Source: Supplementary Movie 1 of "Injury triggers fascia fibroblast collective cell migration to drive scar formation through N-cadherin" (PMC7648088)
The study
The authors film deep skin wounds in living mice and skin-fascia explants in culture, using mice in which fibroblast lineages are genetically labelled, to study how fibroblasts of the fascia (the layer beneath the skin) behave after injury.

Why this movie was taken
It is the live-animal recording of a wound. A 3-mm full-thickness wound was made on the back of an En1Cre;R26mTmG mouse inside a dorsal skinfold chamber and imaged under anaesthesia 14 days later by multi-photon microscopy. Cells with a history of Engrailed-1 expression (EPFs) carry membrane GFP (green); cells without it, including Engrailed-naive fibroblasts (ENFs), carry membrane tdTomato (red). Second harmonic signal was also collected in this set-up; whether it is displayed here is not stated. Single panel; the field covers part of the wound, and the direction of the wound centre is not marked. Printed clock (h:mm:ss) runs from 0:00:00 to 5:57:31, 71 frames, about 5 min apart. Scale bar has no printed length.

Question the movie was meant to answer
What do the green and red cells in the wound do over about six hours; do they move or change arrangement, and if so how and in which direction?

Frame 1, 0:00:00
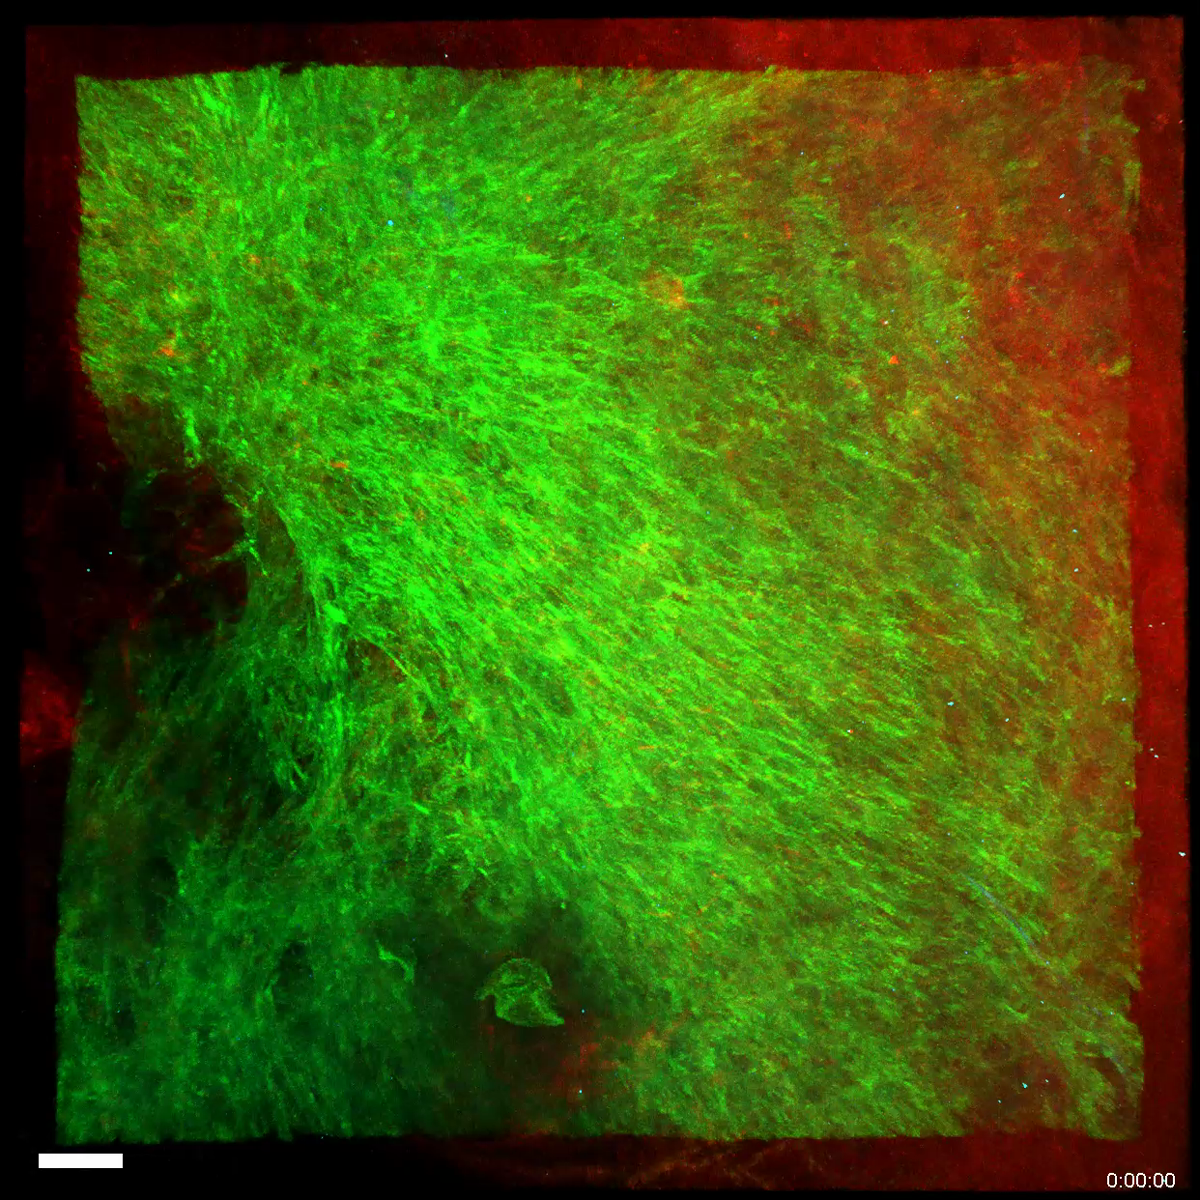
At two weeks, this wound bed is packed with Engrailed-lineage fibroblasts (EPFs), already arranged as an oriented tissue rather than scattered single cells. Mouse back skin consists of epidermis, dermis, a thin muscle layer and loose fascia. After a deep wound, fibroblasts fill the defect, lay down collagen and pull on it; in other work on back skin, EPFs are the main scar-forming lineage. Cre recombination permanently switches membrane tdTomato to GFP, so GFP records past Engrailed-1 expression, not current activity. The tdTomato cells are mixed: ENFs, but probably also vessel and immune cells.

Here the GFP-labelled EPFs form dense, nearly parallel streams of elongated cells that fan out from beside a cell-poor gap. At the gap's margin, strands bend to run along its edge, as expected if the sheet is under tension, though tension is not measured. Away from the gap, EPF signal thins and tdTomato becomes prominent, while small tdTomato-rich spots lie among the EPFs. The straight outer borders are limits of the imaged volume, not tissue edges.

Alignment gives an axis but no direction. The recording tests whether EPFs crawl individually, move together as a sheet, or stay put, and whether tdTomato cells travel with them.

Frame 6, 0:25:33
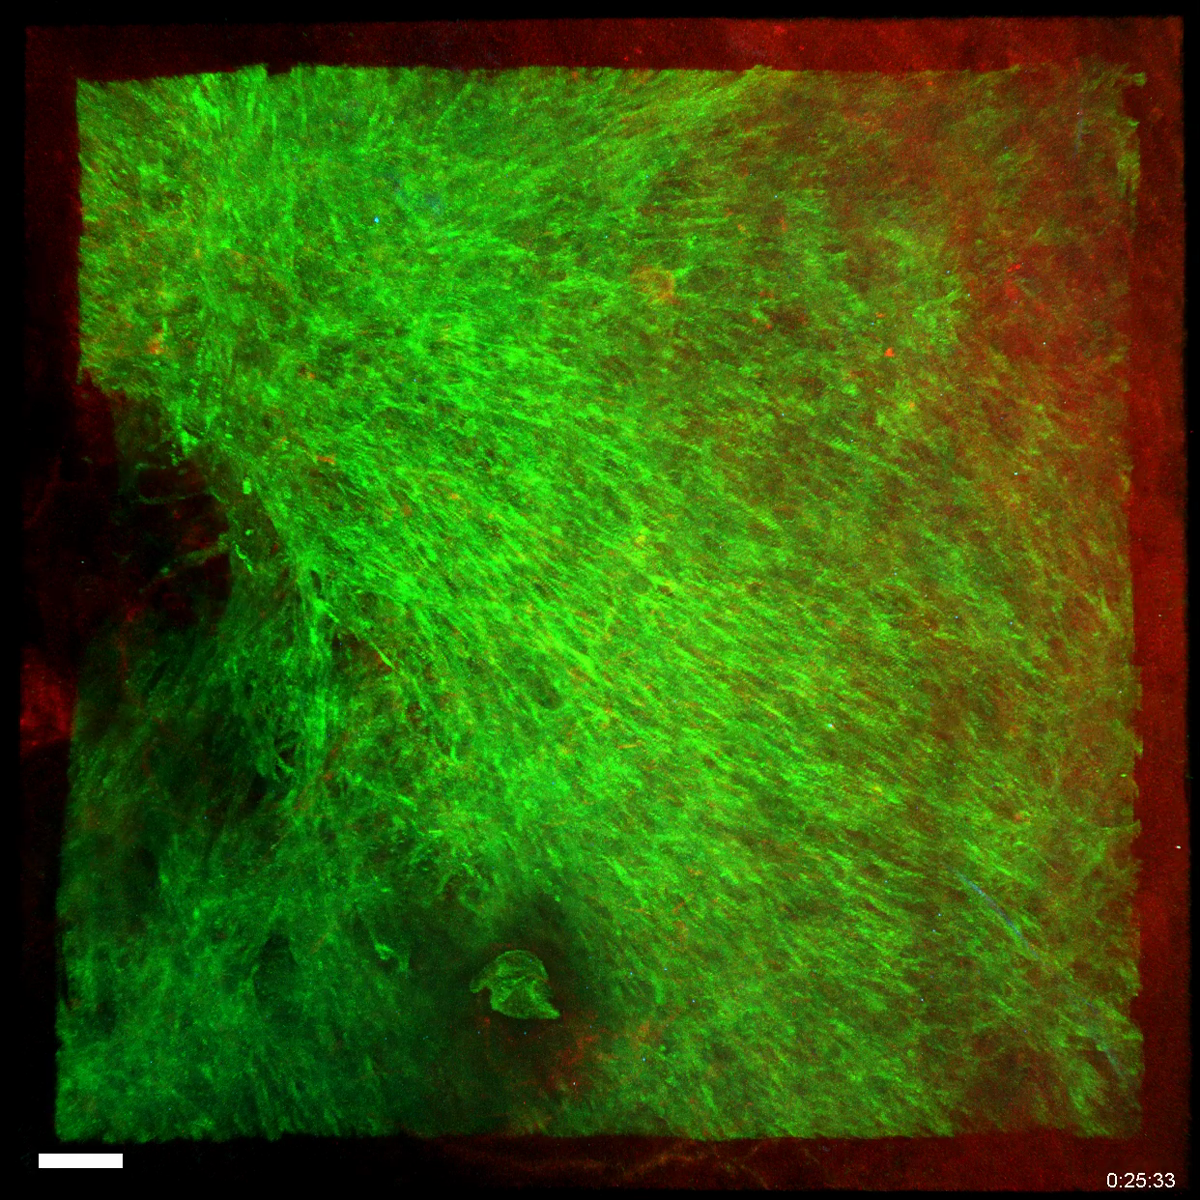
The EPF tissue is already shifting as a connected sheet rather than breaking into individually crawling cells. Over 25 minutes the GFP streams, together with the tdTomato-rich spots embedded among them, shift toward the cell-poor gap while keeping their alignment. EPFs beside the gap move about 0.2 of the scale bar, tissue on one flank slightly more, and the farthest EPFs about 0.12.

About a tenth of the scale bar is shared by every landmark, including distant tdTomato spots and a folded GFP-outlined body, so around half of the margin's movement is probably skin or stage sliding, or settling of the anaesthetised animal. The rest is graded, largest around the gap and smallest far away, which a rigid slide would not produce and which hints at real tissue deformation.

If it is real, the fibroblasts are probably coupled through cell contacts and shared matrix, so that pulling near the gap draws in the tissue behind, tdTomato cells included. The tdTomato signal dims everywhere, even outside the EPF area, which suggests bleaching or less light rather than cells leaving.

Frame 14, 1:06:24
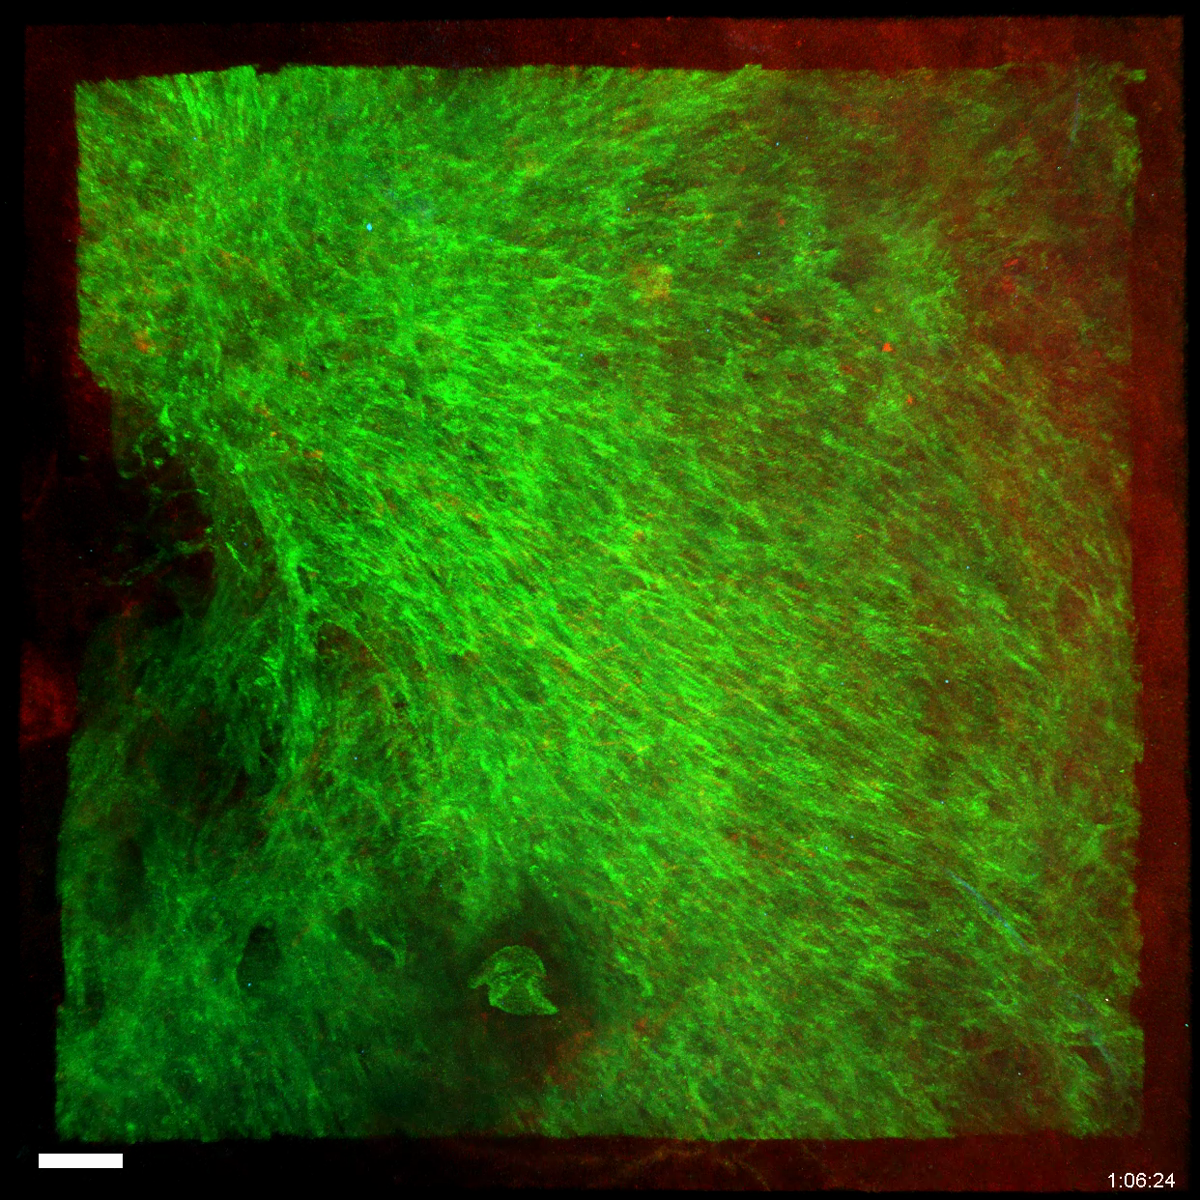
The EPF tissue keeps flowing toward the cell-poor gap as a cohesive sheet, and the gap narrows by nearly a tenth in area as its EPF-lined margin advances into it. Over these 41 minutes the margin cells and strands move about a sixth of the scale bar and the tdTomato-rich spots just behind them almost as much. Neighbours keep their places within the streams.

Far from the gap two behaviours separate. EPFs there still shift by a tenth to a sixth of the scale bar, but tdTomato spots lying among them, and the folded GFP-outlined body, shift only about 0.06 to 0.07, the part that every landmark shares. The EPFs are therefore moving past some structures that stay put, perhaps in another layer.

Tissue on opposite flanks also shifts in different directions, roughly converging on the gap. A sliding stage or skin would not do this alone, so real deformation is now more likely. Near the gap, tdTomato cells keep pace with adjacent EPFs and may be carried along. Adhesions between fibroblasts and shared matrix could transmit the pull; in other work N-cadherin and connexin43 support collective EPF movement (PMC10461395). Active crawling and contraction cannot yet be separated.

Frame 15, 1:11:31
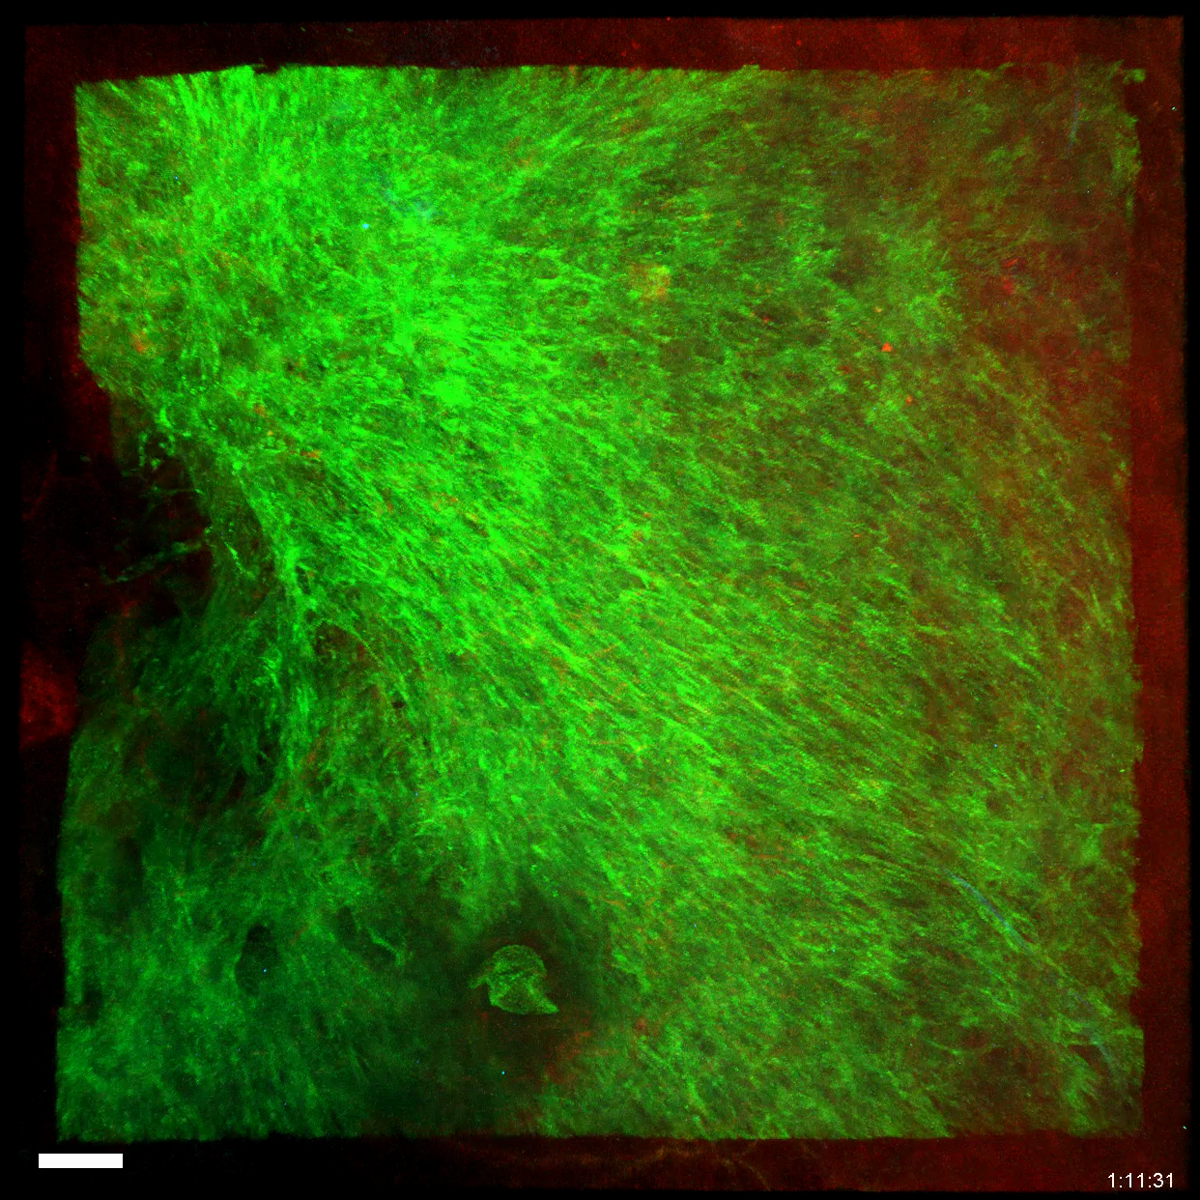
The EPF sheet barely moves in these five minutes. Landmark cells and strands at the gap margin, and the tdTomato-rich spots among the EPFs, shift by no more than a few hundredths of the scale bar, while spots far from the gap stay put. That fits the slow creep already described but is too small to confirm it alone. Neighbours keep their order and the streams keep their alignment, so no EPF is seen breaking away to crawl on its own.

The EPFs behind the margin look much brighter, but membrane GFP is unlikely to accumulate this fast across so many cells, and few could have arrived while the landmarks stayed in place. A change in imaging depth or in light reaching the tissue is more likely, so the brightening should not be read as recruitment or proliferation. A strand crossing the gap also shows more clearly, but it was faintly present before, so it is not evidence of a new protrusion.

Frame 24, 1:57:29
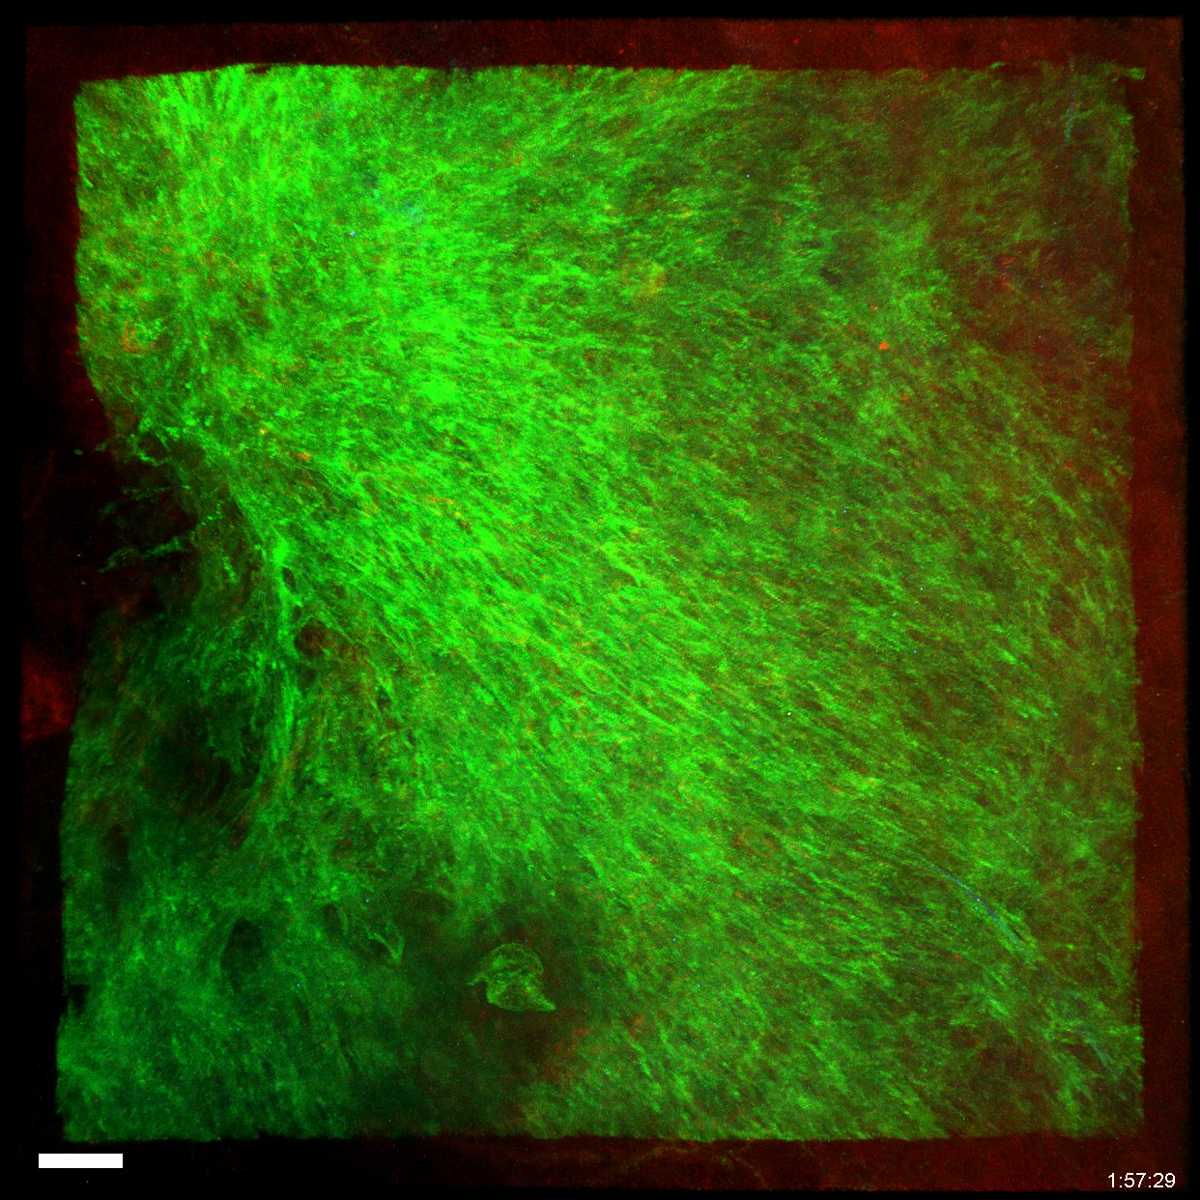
The EPF sheet is still creeping toward the cell-poor gap, slightly more slowly than in the first hour once the shift shared by all landmarks is set aside. Margin cells and the tdTomato-rich spots just behind them move roughly a tenth to a sixth of the scale bar in 46 minutes, in small steps in one direction. EPFs far from the gap also advance, by about a tenth, past tdTomato landmarks that shift only a few hundredths. The moving unit is therefore broad, not confined to the margin.

The EPF strand inside the gap does more than ride along. Its thin outer end reaches forward by about a fifth of the scale bar within half an hour and then draws back, so that its tip ends near its starting place while the margin behind it has advanced. This looks like a cell extending and withdrawing a process, although a thin end could also slip out of the imaged depth.

An EPF-poor, tdTomato-containing pocket just behind the margin becomes somewhat smaller and rounder as EPF streams close up on it. That fits local compaction, but slight refocusing could sharpen the pocket. The movie cannot separate contraction from coordinated crawling.

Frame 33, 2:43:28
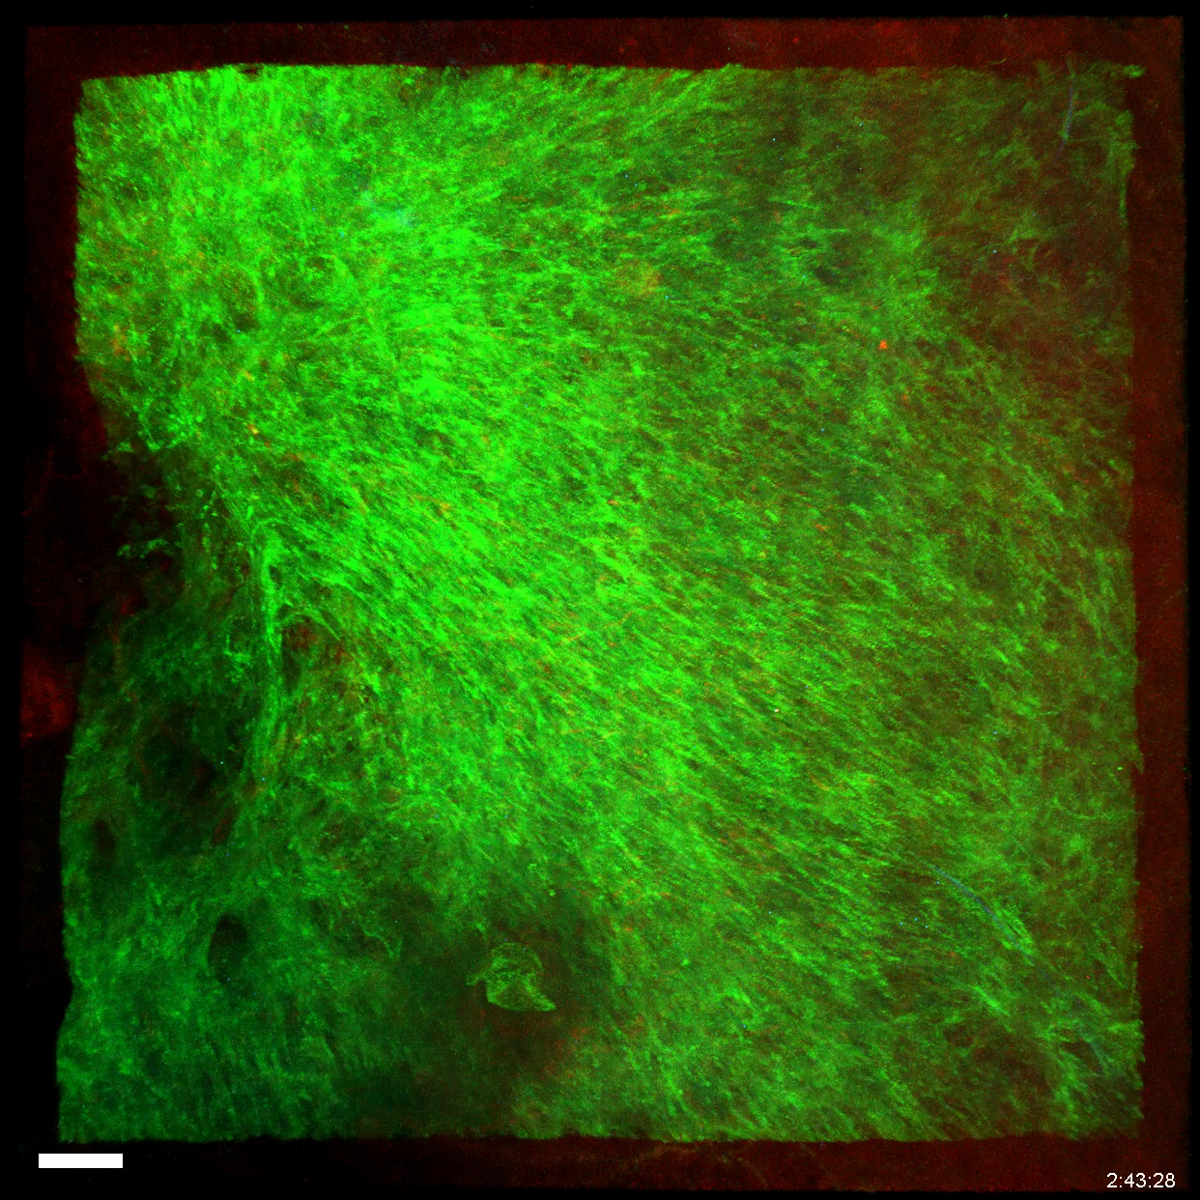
The EPF sheet keeps creeping into the cell-poor gap as one tissue, at about the pace of the previous interval. In 46 minutes the margin bundle and a tdTomato-rich spot behind it advance together by a tenth to a sixth of the scale bar, in gradual steps. EPFs midway across the field move just as far and those at the far side about 0.07, while some tdTomato landmarks among the distant EPFs stay essentially fixed. The deformation is thus a broad gradient through the EPF tissue, and the fixed landmarks probably belong to structures it is not attached to.

The strand in the gap shortens and thickens into a knobbly, branching end. Its tip retreats slightly while the margin advances, which is hard to explain by passive carriage and fits a fibroblast withdrawing its process, though loss of the thin end from the imaged depth is possible.

The small EPF-poor pocket travels with the margin at about the same size, and the tissue beside it shows fewer distinct EPF strands. The margin bundle looks straighter, and a strand arching over the pocket is clearer. Both would fit cells under tension, probably from actomyosin pulling through contacts and matrix, but depth changes could contribute.

